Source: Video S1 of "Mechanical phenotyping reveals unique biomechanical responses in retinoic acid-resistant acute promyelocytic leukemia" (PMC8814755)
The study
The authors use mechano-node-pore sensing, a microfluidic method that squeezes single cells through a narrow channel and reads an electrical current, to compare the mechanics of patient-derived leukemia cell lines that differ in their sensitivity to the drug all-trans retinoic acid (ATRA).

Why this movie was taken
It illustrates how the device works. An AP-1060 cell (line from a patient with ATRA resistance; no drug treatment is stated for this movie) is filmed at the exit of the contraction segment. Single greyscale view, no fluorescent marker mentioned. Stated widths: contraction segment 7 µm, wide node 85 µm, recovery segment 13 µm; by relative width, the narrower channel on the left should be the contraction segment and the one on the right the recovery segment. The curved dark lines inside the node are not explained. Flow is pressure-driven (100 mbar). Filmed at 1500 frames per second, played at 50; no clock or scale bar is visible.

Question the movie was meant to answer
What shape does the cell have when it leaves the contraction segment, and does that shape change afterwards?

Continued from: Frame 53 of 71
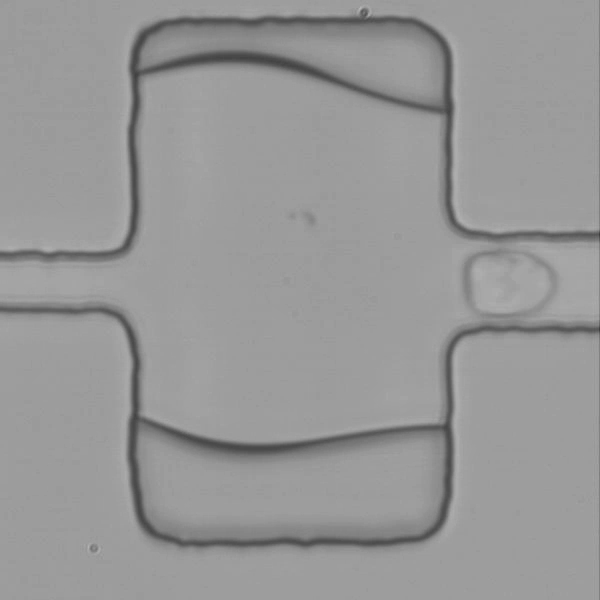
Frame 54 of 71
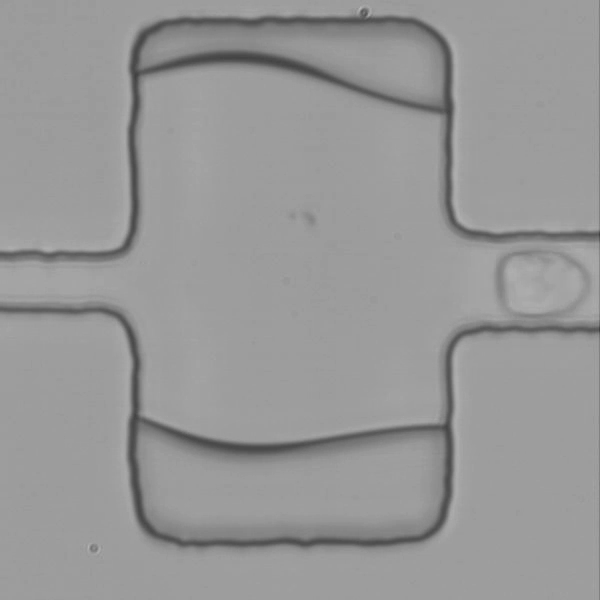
The AP-1060 cell now lies wholly inside the recovery segment and travels at close to a steady speed, still holding its blunt-rear, tapered-nose shape about 22 ms after release. It advances about as far as in the previous 0.7 ms step, which supports the view that its acceleration has ended. With the pull gone, it goes from about 1.365 to 1.355 times as long as wide, so the slight stretch it took on at the mouth is perhaps already relaxing, though one step is near the limit of the measurement. Such a quick give and return would be elastic. The dark patch stays beneath the same flank.

The setting changes how this shape can be read: channel flow, faster along the middle than at the walls, can itself favour a rounded front and flat rear. Because the cell carried this form through the slow node, the flow here did not create it, but could help keep it. Resistance from cytoplasm, nucleus and cytoskeleton remains the likelier cause.

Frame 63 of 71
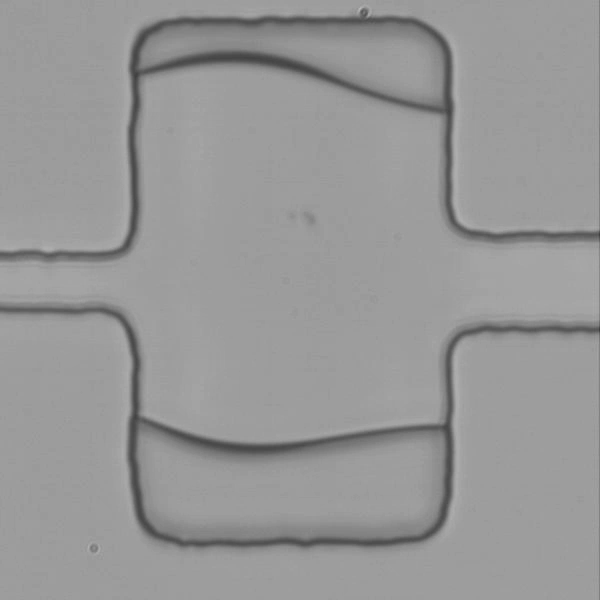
The AP-1060 cell leaves view down the recovery segment still carrying most of the deformation from its squeeze. Its rear advances about 5.5 µm per frame (near 8 mm/s) at a constant rate, which confirms that it had reached a steady speed. At about 23 ms after release, its blunt rear and both softened corners are still there as the nose passes out of view. By 24 ms only a sliver of the rear remains, and then the cell is gone.

For this cell, the answer is two-phased: it came out bullet-shaped, widened within a millisecond or two, then rounded only slowly, from about 1.42 to 1.34 times as long as wide over the next 17 ms while its rear corners softened. The stream then stretched it slightly as it entered the segment. Elastic spring-back probably explains the first phase, and viscous cytoplasm, nucleus and cytoskeleton the second. Whether it becomes fully round later, or stays partly deformed, happens beyond this view.

The cell leaves no visible fragments behind, so nothing suggests gross rupture, though small membrane damage would not show here. No second cell has appeared.

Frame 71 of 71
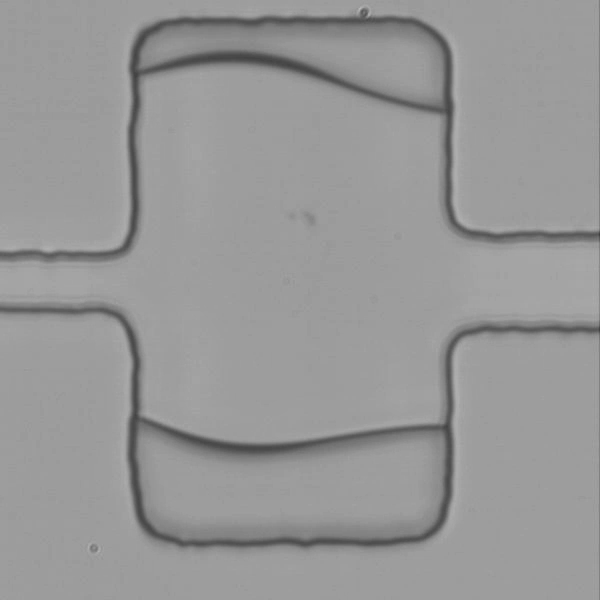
The AP-1060 cell is out of view, and nothing visibly changes over the last 5 ms: no second cell appears and no fragments trail behind. The curved lines and the stuck speck also stay put, so the cell's passage left no visible disturbance in the node, and the boundaries were steady throughout the test of its recovery.

The movie therefore ends with one passage by one cell. That cell shows quick partial widening, probably elastic, followed by slow, incomplete rounding across the node, probably held back by viscous cytoplasm, nucleus and cytoskeleton. It left with most of its bullet shape, so whether the slow phase would end in a round cell or a lasting deformation is unresolved. With no untreated-versus-ATRA or sensitive-line comparison here, the behaviour cannot be tied to drug resistance.

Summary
Pressure-driven flow pushes an acute promyelocytic leukemia cell through a channel narrower than itself. Its cortex, cytoplasm and nucleus must deform, and their elastic and viscous properties set how it recovers. The cell's front enters view at about 10 ms, and by 12 ms it reaches the exit, squeezed from wall to wall with a rounded front and flat rear. Once free, at about 13 ms, it has widened to about 11 µm within a millisecond or so, probably by elastic recoil helped by the spreading flow, while shortening by only a few percent. How much it widened is uncertain, between about a tenth and a half, because the blurred channel wall hides the confined width.

It then crosses the node as a bullet about 15 µm long and 11 µm wide, rounding slowly from about 1.42 to 1.34 times as long as wide. It tilts to about 16°, then swings back into line as the stream converges, its interior turning with its outline. From about 30 ms the stream speeds it into the recovery segment, stretching it by only about 1%. It leaves view at about 37 ms, still longer than wide and blunt at the rear, and no second cell follows.

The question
The movie answers most of it. The AP-1060 cell leaves the contraction segment as a bullet, with a rounded leading end and flat, cornered rear (frames 19–21). Its shape does change afterwards, in two phases. It widens quickly at the exit, then rounds slowly across the node (frames 21–46): its excess length over width falls by nearly a fifth, the rear corners blunt from a radius of roughly 1.8 to 2.6 µm, and the flat rear bows slightly. Rounding stops as the converging stream pulls on it (frames 46–49), and a slight stretch follows (frames 50–52). The cell is far from circular about 20 ms after release. Its shape before the squeeze and beyond the view is unseen, so slow full recovery and partly lasting deformation cannot be separated.

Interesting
1. The cell seems to recover in two phases: widening in 1–2 ms, then slow rounding that would take tens of milliseconds or more to finish. Elastic cortex and slower viscous cytoplasm or nucleus could explain this. The stiffness and viscosity of HL-60 leukemia cells in another flow assay imply about 10 ms (PMC6346011), and epithelial cells in this kind of device recovered at once, within 40 ms, or later (PMC5958920). Confidence in the slow rounding is high, in its cause moderate, as flow and roof or floor contact may contribute. Film many cells farther downstream at several pressures, with actin or myosin inhibited.

2. The dark patch and mottling keep their places as the cell tilts and then turns back by about 15°. The interior may be gel-like, or the patch anchored to nucleus or cortex. Confidence is high for co-movement, low for the cause. Label the nucleus and granules, and track them during exit.

3. The accelerating stream lengthens the cell by only about 1%, and the stretch perhaps begins to relax once the speed is steady. Fluid stress is probably small beside cell stiffness, so the walls do nearly all the deforming. Confidence is moderate. Map the flow with beads, raise medium viscosity, and compare softened cells.

